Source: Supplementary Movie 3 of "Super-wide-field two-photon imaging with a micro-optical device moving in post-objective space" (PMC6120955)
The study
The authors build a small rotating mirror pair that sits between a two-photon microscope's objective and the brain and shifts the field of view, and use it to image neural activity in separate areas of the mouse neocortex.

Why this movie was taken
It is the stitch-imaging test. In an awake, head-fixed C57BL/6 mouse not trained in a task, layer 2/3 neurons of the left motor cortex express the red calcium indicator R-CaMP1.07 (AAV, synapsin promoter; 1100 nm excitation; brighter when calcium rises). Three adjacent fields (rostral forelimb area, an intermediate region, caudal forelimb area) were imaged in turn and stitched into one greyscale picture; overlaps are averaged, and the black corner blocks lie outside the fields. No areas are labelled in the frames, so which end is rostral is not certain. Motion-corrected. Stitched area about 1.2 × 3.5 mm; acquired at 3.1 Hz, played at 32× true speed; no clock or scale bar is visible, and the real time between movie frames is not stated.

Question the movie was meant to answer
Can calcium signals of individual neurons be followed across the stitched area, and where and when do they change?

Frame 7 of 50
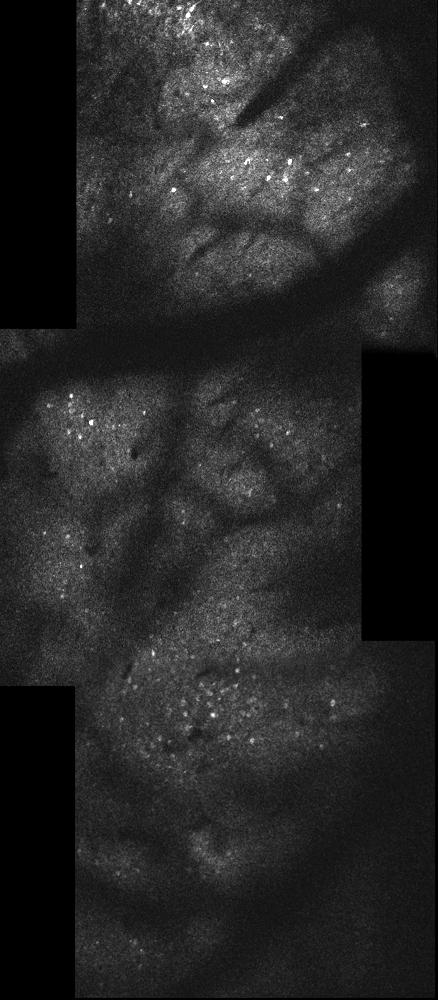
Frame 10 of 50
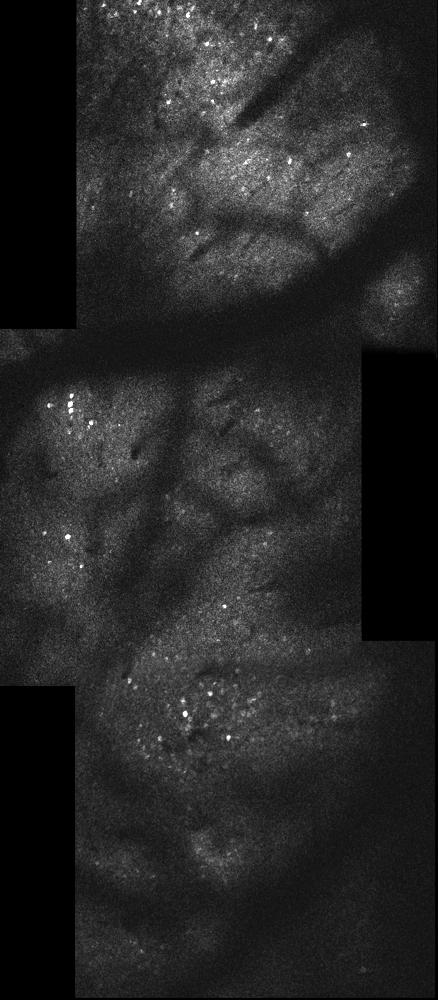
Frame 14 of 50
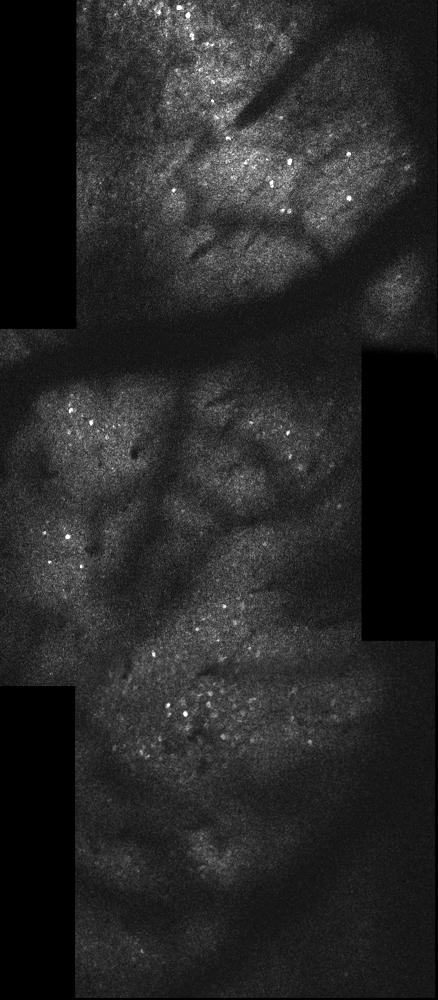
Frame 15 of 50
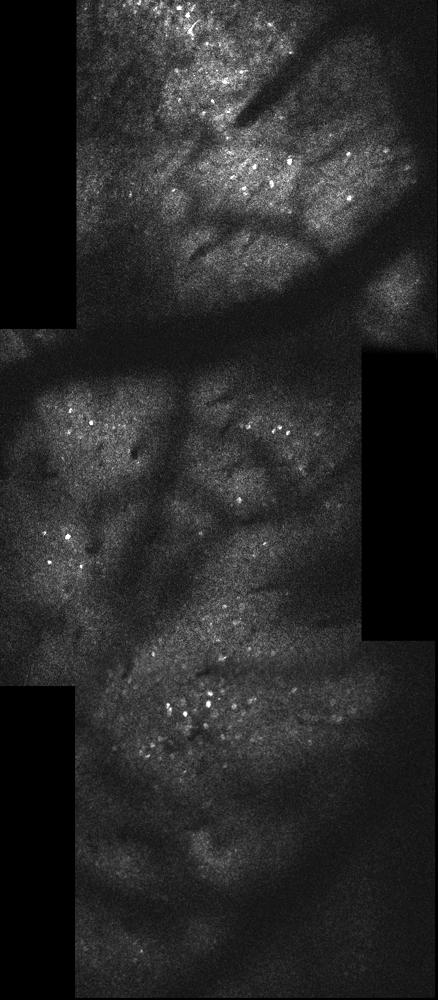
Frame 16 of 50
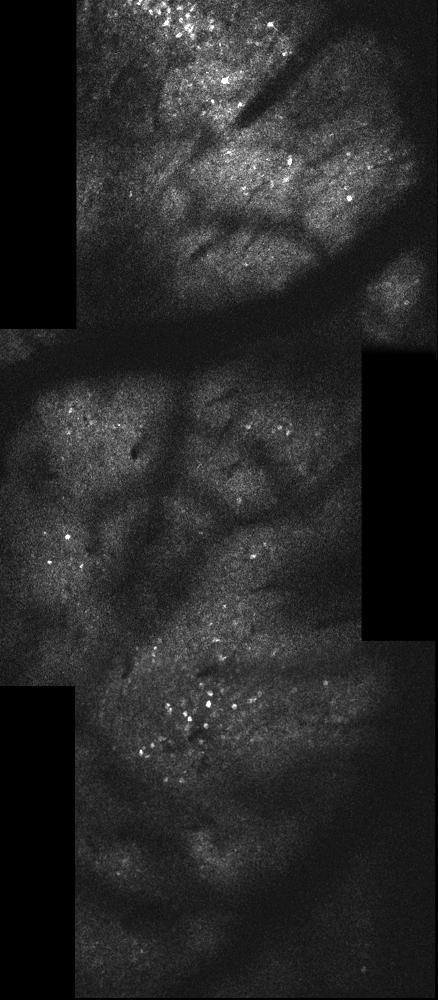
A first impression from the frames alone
Two tonically bright neurons in separate fields lose calcium around the shared neuropil rise, opposite in sign to the tissue around them. Seen: the middle-field soma is bright through most of the movie but drops to half or less at 24-25, when neuropil rises in all three fields, and is bright again at 26. The central-patch soma fades stepwise over 20-24 and is bright again at 25. Other somata rise in the same steps, so a general loss of light or focus does not fit easily. Established: cortical neurons, including interneuron classes, can change firing in opposite directions with behavioural state, and synapsin labels interneurons too. Inference: these may be tonically firing cells, possibly interneurons, suppressed when a shared input arrives, which would briefly release their neighbours. Against it: the middle-field soma also dips at 5-8 without a shared rise, and it shows no comparable drop at 15. With one clear event this may be coincidence.

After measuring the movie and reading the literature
Two bright neurons dim, no proven link
Two steadily bright neurons dim around a shared rise in brain activity, but seven of their nine dips come at other times and few other steady cells drop with them, so opposition to the surge is not shown and ordinary pauses in firing are the simpler account.

The decisive tests, many shared rises with behaviour, a reference signal and cell labels, cannot be run on 50 frames. What follows judges only whether this clip supports opposite-sign neurons.

The first reader saw two nearly always bright neurons lose calcium around a background rise shared by all three motor-cortex fields. Most pieces are real. The rise peaks at frame 25, 10 to 17% above usual in every field, with a smaller one at 15. The intermediate-field cell falls to 54% of its ring-subtracted level, and the rostral-field cell fades over frames 20-24 and returns at 25.

The link to the rise is not shown. Only two of the cells' nine dips fall there. The intermediate cell is dimmest at frame 8 and the rostral cell just as dim at 29, both without a rise. Both falls begin before the background moves, neither cell dips at frame 15, and at the peak one is low while the other has recovered.

Other steadily bright cells do not clearly join them. Of 41 tonic sites, 2 or 3 fell by more than 30%, about the number at any other moment, and 6 were negatively correlated with background where shifted controls give 6.5. Cells joining the rise were in clear excess, so coupling can be detected. In the somatosensory movie 171 tonic sites showed no extra dips at seven background peaks.

Some measurements point the other way. Small dips in ring-subtracted traces are more frequent at both rises (9 of 41 sites against 4.3 expected at 24-25), and six tonic sites, the rostral cell among them, are unusually low in background correlation where two are expected. These effects disappear in raw traces and for large dips. Subtracting a brightening surround would produce them, but raw traces err in the opposite direction, so weak suppression remains possible.

I therefore favour ordinary pauses in firing, at about 75%, with real suppression at about 15%. The cause of the pauses is untested. Isolated transients decay in about two frames; published R-CaMP1.07 decays of 0.28-0.92 s suggest roughly 0.32 s per frame, an inference. The two cells fall more slowly than that, so their firing may slow rather than stop.

Neurons suppressed during movement or arousal are already described, including in motor areas. The source paper's figure for this recording gives mean images and correlations, not these cells. Its 8.1-minute recording could settle the question.

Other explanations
1. Real suppression of some cells by the shared input or movement: about 15%. For: A's minimum is on the peak; B's correlation rank 0.02; the small-dip excess in ring-subtracted traces at both rises; such cells are known. Against: onset before the rise; neither A nor B dips at 15; equal or deeper dips elsewhere; no excess of large dips, of >30% falls or of negative correlations; none in Movie 2. Interneuron identity is untested.
2. A pause that precedes and releases neighbours: about 2%. For: both falls start 1-4 frames before the rise. Against: the other 7 troughs are not followed by a comparable rise, except that A's trough at 13 precedes the smaller one at 15.
3. Ring over-subtraction and display clipping: contribute, but do not create the dips. The ring under B rises about 10 at frame 24, a third of the 94 to 64 step; raw traces still dip. Probably the source of the small-dip excess (inference).
4. Axial shift, focus or light loss: about 5%. For: one plane, axial resolution 9-12 um, no reference channel. Against: lateral drift at most 0.2 px; neighbours hold or rise in the same frames (A4 62, 48, 52; A3 12, 35, 55 at 24-26), though A4 does lose about a fifth after ring subtraction.
The remaining few per cent is other causes.

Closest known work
Nearest opened: PMC11136495 (passages), two-photon mesoscope in awake mice. It reports neurons negatively correlated with walking and strongly suppressed during arousal/movement, with higher concentrations in areas including secondary motor cortex. Same: wide-field single-cell imaging with a minority of opposite-sign cells. Differs: repeated bouts with behaviour; here one clear rise and no behaviour. Left as new: nothing established; at most two hand-picked cells.
PMC12095750 (passages): motor cortex layer 6 corticothalamic neurons suppressed during movement; different layer, trained task.
PMC6557841 (abstract; keyword passage in a check was not relevant): neuron-network coupling is cell-type specific in V1.
PMC5030095 (abstract only): locomotion and interneuron classes in V1.
PMC5480891, PMC3393713 (passages): R-CaMP1.07 decay times.

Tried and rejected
My first draft said there was no meaningful excess of dips at the rise; the per-cell shift test shows a small one in ring-subtracted traces only, now reported. That test was run at 3 thresholds, 4 windows and 2 trace types without correction. The 24-25 count is not unique: among two-frame windows it ranks in the top 4-7%, with equal or higher counts at frame 13 or 29.
Excess of >30% falls among tonic sites: none (2-3 of 41). Negative coupling: none in excess (6 of 41, controls 6.5). Raw negative correlations: 1 of 41, biased by neuropil.
Movie 2: dips at 7 peaks, 181 observed against 188 (sd 18) expected, p 0.66; negative cells 3.5% against 4.0% shifted; lowest r -0.37 is at the 5th percentile of control minima; positive cells 35.7% against 3.6%.
Joint A-low and recent B trough: 5 of 49 positions, 2 of them (24, 25) at the rise.
Temporal averaging: no sizeable frame-to-frame noise correlation.
Limits: 8-bit clipped video, 50 frames, one large rise, simple rings, detected sites not all proven somata.

